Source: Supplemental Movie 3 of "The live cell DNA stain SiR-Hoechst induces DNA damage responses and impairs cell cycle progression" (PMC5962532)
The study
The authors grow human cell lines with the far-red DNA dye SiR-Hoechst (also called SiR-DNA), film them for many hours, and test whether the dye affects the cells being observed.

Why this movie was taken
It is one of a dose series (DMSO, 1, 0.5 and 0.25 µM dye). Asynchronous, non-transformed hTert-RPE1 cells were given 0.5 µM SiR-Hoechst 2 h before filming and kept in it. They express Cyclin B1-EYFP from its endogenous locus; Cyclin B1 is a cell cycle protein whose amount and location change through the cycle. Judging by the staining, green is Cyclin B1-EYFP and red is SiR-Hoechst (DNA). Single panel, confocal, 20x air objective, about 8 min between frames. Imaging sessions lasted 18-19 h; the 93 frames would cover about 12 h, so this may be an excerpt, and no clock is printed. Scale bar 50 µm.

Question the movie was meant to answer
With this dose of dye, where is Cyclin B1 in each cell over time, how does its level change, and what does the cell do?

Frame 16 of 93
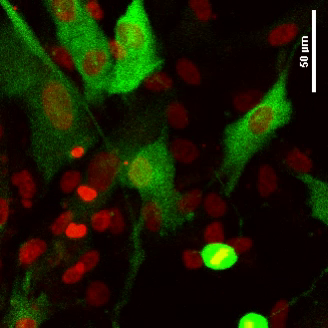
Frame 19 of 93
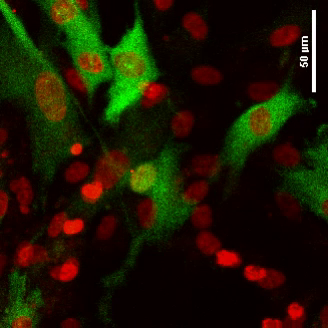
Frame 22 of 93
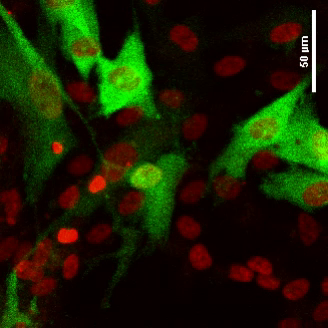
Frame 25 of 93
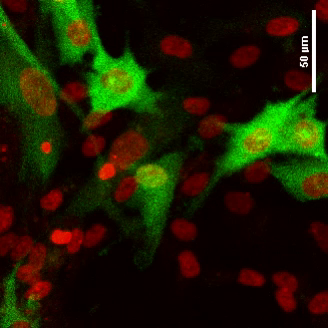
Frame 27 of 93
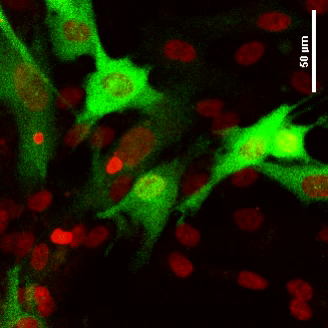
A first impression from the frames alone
Cells hold Cyclin B1 in an intact nucleus for hours, then lose it without mitosis. Seen: the central cell goes from mainly cytoplasmic to nuclear Cyclin B1 by about frames 14-19. It never rounds or condenses its DNA, and its signal fades at about frames 56-69, leaving one smooth nucleus. Dividing cells in the same field go from nuclear flooding to anaphase in about 25-35 min. Known: p21 can retain inactive CDK1-Cyclin B1 in the nucleus after damage, and APC/C-Cdh1 can then destroy the cyclin in G2. Inference: dye in DNA, or dye plus imaging light, triggers a DNA-damage G2 exit. Other cells stay bright, so general bleaching does not explain the loss.

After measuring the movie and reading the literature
Dye-stained cells quit dividing: already the paper's result
Two followed cells grown with the DNA dye moved the division protein Cyclin B1 into an intact nucleus for hours and then lost it without dividing, which the source paper already reports and counts; one brighter neighbour lost it without that nuclear step, a route known from irradiated cells.

A human cell normally builds up Cyclin B1 in its cytoplasm, moves it into the nucleus minutes before division, and destroys it as the chromosomes separate. The first reader saw cells that keep it in an intact nucleus for hours and then lose it without dividing. Two of the three named cells show the whole sequence. In the central cell the nucleus/cytoplasm ratio rises from 0.54 to 1.49 by frame 19, stays above 1.3 for about 46 frames (~6 h), and the signal is gone by frame 69, leaving one smooth nucleus. The large-nucleus cell holds a ratio of 2.3-2.8 and fades between frames 71 and 87. The third enters already nuclear, so its import was not seen. Two dividing neighbours go from flooding to anaphase in about 24-40 min. Other cells stay bright at the same frames, so bleaching and focus do not explain the loss. One 1 µM cell repeats it. No completed case was noticed in the DMSO, 0.25 µM or U2OS movies, which is weak evidence from small crops.

The movie cannot test cause: damage, p21, APC/C-Cdh1 and senescence are unmeasured. The source paper supplies that evidence, and the finding is its own. The text names this fate, Figure 1a shows it and Figure 1c counts it: 3% of importing cells in DMSO, 24% at 1 µM, none in U2OS, with 0.25 µM not significant. Without imaging, 27% of cells with nuclear Cyclin B1 were in G2 against 5% in DMSO, with supporting p21 and gammaH2AX data. Light adds to it: Figure S2 shows fewer divisions at higher laser power even in DMSO, and the dye effect at both powers. The first reader's 'dye, or dye plus light' is therefore supported at population level, but no single cell can be assigned to the dye.

One detail is not in the paper. The bright upper cell loses Cyclin B1 at about frames 48-60 without dividing and with more signal in cytoplasm than nucleus throughout frames 13-56. A second candidate, the elongated cell, had a mild nuclear excess at frames 37-44 (ratio up to 1.26), so I do not count it. Direct loss is known in irradiated late-G2 RPE-1 cells with high Cyclin B1, and at low rate in undamaged cells (PMC5007458). One cell without a matched control shows only that the route occurs here, not that the dye causes it. Scoring it across the uncropped dose series would tell. The stated finding is real, correctly read, and already published by its makers.

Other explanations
(1) Light as contributor or cause. For: Fig S2, opened, shows fewer mitotic entries at 190 than 86 µW even in DMSO; its legend gives G2 arrest of 0.23% and 2.2% in DMSO and 4.8% and 7.9% in 1 µM dye at 86 and 190 µW. Against as sole cause: the dye effect is present at low light and without imaging. Contributor: likely; sole cause in a given cell: about 10%. (2) Spontaneous G2 exit: seen in 3% of DMSO importing cells; about 10% for a given cell (overlaps with 1, since DMSO cells are also imaged). (3) Bleaching, focus or leaving the plane: other cells stay bright, DNA persists, five-section volumes were captured, although how the movie displays them is not stated; <2%. (4) Missed mitosis: 8-min sampling, nearby anaphases easily seen, one persistent nucleus; <2%. (5) Polyploidy in the large-nucleus cell: untested; does not explain the normal-sized central cell.

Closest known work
PMC5962532 (opened, the source): same cells, event and explanation; nothing new is left in the stated finding. PMC5007458 (opened, keyword passages), nearest for the extra cell: irradiated RPE-1 Cyclin B1-YFP cells either translocate Cyclin B1 to the nucleus or, with higher Cyclin B1 in late G2, lose it directly; a small share of undamaged cells also does so. What differs is only the setting: SiR-Hoechst plus imaging, one cell, no matched rate. PMC5418196 (opened, keyword passages): etoposide in RPE Cyclin B1-eYFP gives the same nuclear accumulation then degradation, linked to p21 and APC/C-Cdh1. PMC10509460 (opened, keyword passages): SiR-DNA causes mitotic bridges and gammaH2AX; no Cyclin B1 passage was returned. PMC4615111: not available, title only.

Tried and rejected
My first reading of the elongated cell as a second direct-loss cell was withdrawn after tracking it back: N/C 1.03-1.26 at frames 37-44. Automatic tracking of the large-nucleus cell and late right-hand cell failed; hand anchors were used. Central-cell ring values after frame 65 are contaminated by a neighbour's process and unused. Bleaching, repeated frames and focus loss rejected. Direct loss was not exhaustively tracked in other movies. The a check search gave nothing closer.

